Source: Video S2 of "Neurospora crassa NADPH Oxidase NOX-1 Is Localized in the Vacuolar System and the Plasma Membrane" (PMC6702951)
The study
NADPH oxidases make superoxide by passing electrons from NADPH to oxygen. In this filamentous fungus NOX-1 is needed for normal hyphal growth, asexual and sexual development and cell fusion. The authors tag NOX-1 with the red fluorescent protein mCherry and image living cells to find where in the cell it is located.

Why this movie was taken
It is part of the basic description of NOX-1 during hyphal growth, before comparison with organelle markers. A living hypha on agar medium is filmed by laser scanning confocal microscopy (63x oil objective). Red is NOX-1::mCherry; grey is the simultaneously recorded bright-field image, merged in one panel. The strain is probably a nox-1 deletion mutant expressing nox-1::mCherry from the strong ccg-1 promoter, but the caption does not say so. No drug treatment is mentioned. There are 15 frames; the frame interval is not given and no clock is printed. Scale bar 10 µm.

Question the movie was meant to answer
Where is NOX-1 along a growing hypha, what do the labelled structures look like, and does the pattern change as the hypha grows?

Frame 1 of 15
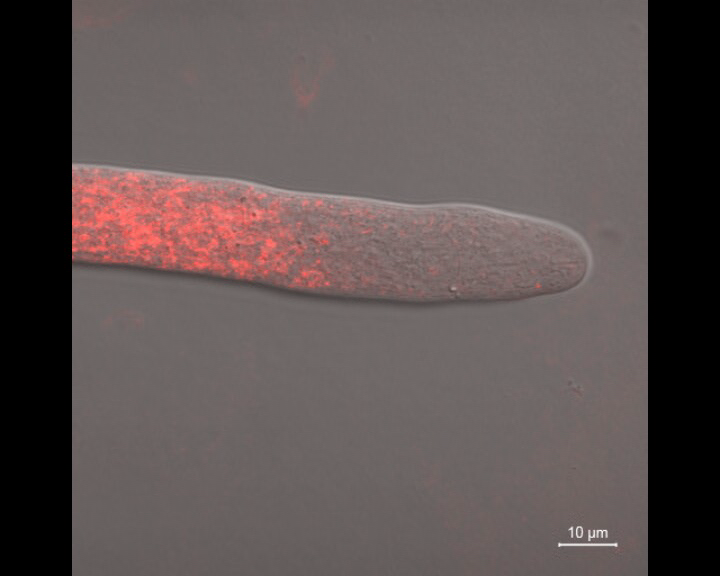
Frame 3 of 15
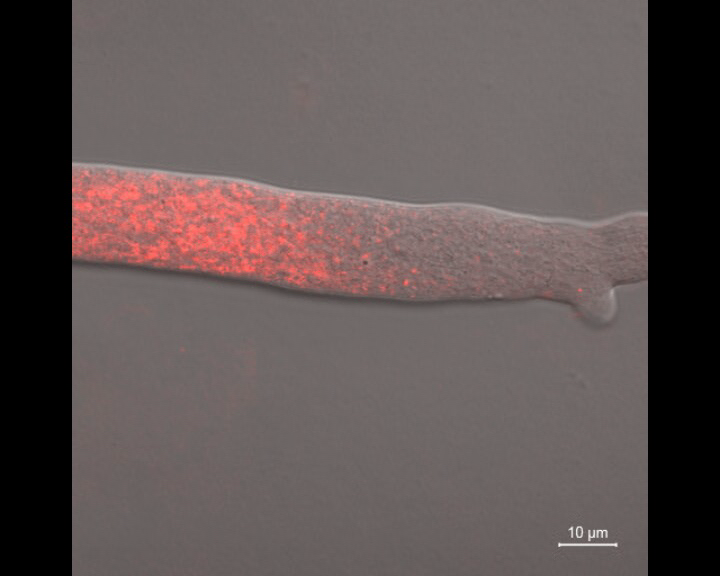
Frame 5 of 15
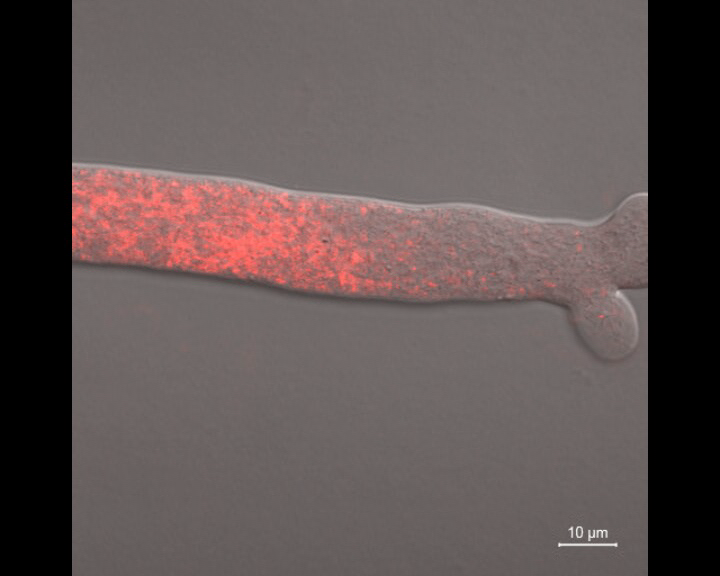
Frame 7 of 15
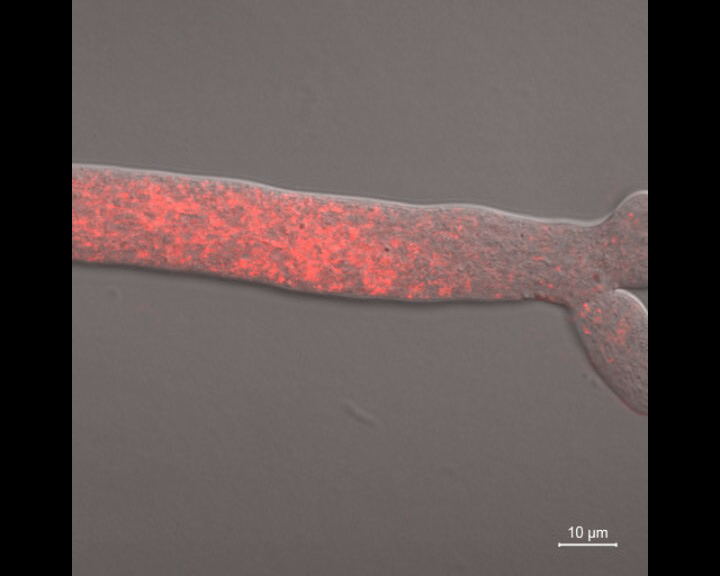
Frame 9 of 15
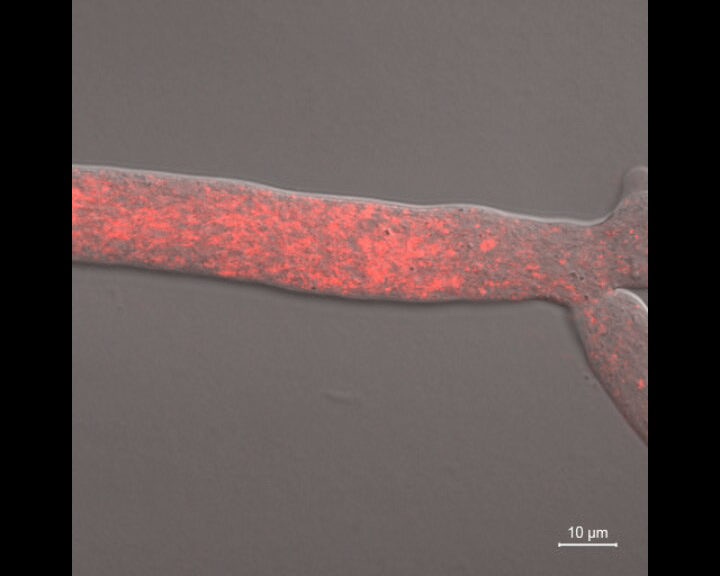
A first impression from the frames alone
The slower advance of the NOX-1 mesh may be what simple volume conservation predicts. The notes measured about 9 µm of tip advance in the first interval against about 3-5 µm per interval for the mesh, and read this as the mesh trailing growth. But the new tip is only about 12 µm wide and the trunk about 17 µm. For round tubes the area ratio is about 0.5, so filling the new tip needs only about 4.5 µm of trunk flow, close to the mesh speed. The later rise to about 8-9 µm per interval follows the addition of growing routes. Inference: the mesh may ride passively with little slip, so the trunk could serve as a flow meter for growth outside the field. Active retention is not required to explain the early lag.

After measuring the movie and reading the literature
Red vacuole network probably drifts with the cytoplasm
In one filmed fungal thread the labelled vacuole network moved forward more slowly than the tip, and most of that difference is what filling a narrower new tip from a wide trunk would produce, although whether the network truly rides the flow was not tested.

What is missing comes first. Passive carriage needs an inert tracer, a clock, a field that holds every tip, and a test with flow or microtubules stopped. None exists here. The evidence is one hypha in one movie, and tip and mesh can be compared in one interval.

A hypha grows at its ends, and cytoplasm behind must move forward to fill the new volume. If a narrow tip grows from a wide trunk, the trunk contents move less than the tip. The first reader proposed that this explains the slow NOX-1 network.

The lag is real. The tip advanced 9.0 µm between frames 1 and 2, with the trunk wall fixed. The red front moved 1.2-1.9 µm by registration and up to 2.9 µm by other whole-width measures; thirds of the width gave 1.4-5.9 µm. A control recovered known shifts to about 0.4 µm. Later intervals run at 2.4-4.5 µm, then 6.0-6.6 µm from frame 6. The claimed 8-9 µm is not supported by registration.

Treated as round, the hypha gained 873 µm3, equal to 3.9 µm of trunk flow. Geometry therefore covers most of the gap, from 9.0 down to 3.9 µm. The reader's 4.5 µm is close, though about 40% of the gain was widening behind the old tip.

Absence of slip is not shown. The front fell short of 3.9 µm in interval 1. Cumulatively it stays below the in-field minimum in 4 of 5 comparisons, but per interval only the first is short, so the rest is carryover. One optical plane, water entering near the tip, or retention could each account for it.

Unlabelled granules favour shared motion weakly (34 pairs near the red shift, shuffled mean 26, p = 0.04), with a broad peak and ambiguous matches. Objects near the lower wall move differently from the front, which counts against simple plug flow, and texture correlation failed.

The later speed-up cannot be tied to added routes: the main tip is out of view, and the upper bud is seen only after the rise. The neck also widens from 11.4 to 15.4 µm, so the 0.5 area ratio does not last.

The other two movies cannot test this. The source text, Figures 2 and 7 and the supplement texts describe static patterns; Figures 1, 3-6 and 8 were not opened. Bulk-flow carriage of Neurospora vacuolar compartments is already in print (PMC10124863). What remains new is one volume estimate and one possible slip, so I score it low.

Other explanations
1. Active retention or retrograde transport of the network, about 20% as a contributor. For: front short of the volume demand in interval 1. Against: no per-interval shortfall in intervals 2-5, where however the demand is only a lower bound. Untested: needs motor or cytoskeleton perturbation.
2. Growth water entering ahead of the front, so less cytoplasm is drawn through the trunk; about 20% as a contributor. Explains the interval-1 shortfall without retention. Untested: needs a tracer in the tip and trunk.
3. Single optical plane, ragged or blunting front, about 30-40% that this alone explains the shortfall: interval-1 estimates run from 0.3 to 5.9 µm, which brackets the predicted 3.9.
4. Directed motor-driven forward transport instead of bulk flow, about 15%. Similar movement of unlabelled granules fits either, since they could share motors. Untested.
5. Speed-up caused by added growth routes: cannot tell. The rise at 6-7 follows the lower branch (frame 3) but precedes the first sight of the upper bud in frame 8; recovery or widening of the unseen main tip, or uneven frame spacing, would do the same.
6. Stage drift, bleaching or saturation, under 5%: walls fixed, under 0.7% of pixels at ceiling.

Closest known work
Nearest opened: PMC10124863 (Bowman 2023, by keyword): N. crassa prevacuolar compartments 'moved with the bulk flow of the cytoplasm, maintaining their position relative to the tip as the hypha elongated'. Same: vacuolar-system organelles carried by bulk flow. Left as new: a volume estimate for one interval in one hypha, and a front that falls behind a narrowing, branching tip.
PMC12069525 (T. reesei, by keyword): organelles that drift passively used to show tipward streaming, linked to hyphal extension. Same: organelle as flow reporter. Differs: species, early endosomes.
PMC2694278 (opened): Neurospora streaming toward the colony edge; cites Lew 2005 on mass flow and pressure-driven extension (title only).
PMC5133687 (by keyword): cites kinesin-1 as responsible for vacuolar migration, which favours a motor rival; also lists Ramos-Garcia 2009, PMC2794216, bulk flow propels nuclei in mature N. crassa hyphae, which could not be opened.
Heaton 2010 growth-induced mass flow and Lew partial plug flow are recalled only; searches did not return them.

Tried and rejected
Texture correlation, red and bright field: z about 4 at most, shifts scattered; tubules cannot be followed between frames. Flux speeds after frame 11: left and right densities nearly equal, senseless values. Registration after frame 11 not used. Single granule tracks not trusted: candidate matches (4-5 2.4 against red 2.4; 5-6 2.8 against 3.8; 6-7 7.9 against 6.6; 8-9 8.4 against 6.0; 10-11 5.9 against 6.0 µm) were chosen by hand and several others fit. Lower-wall objects rejected as flow tracers. Branch volumes from hand-drawn outlines are small terms only.

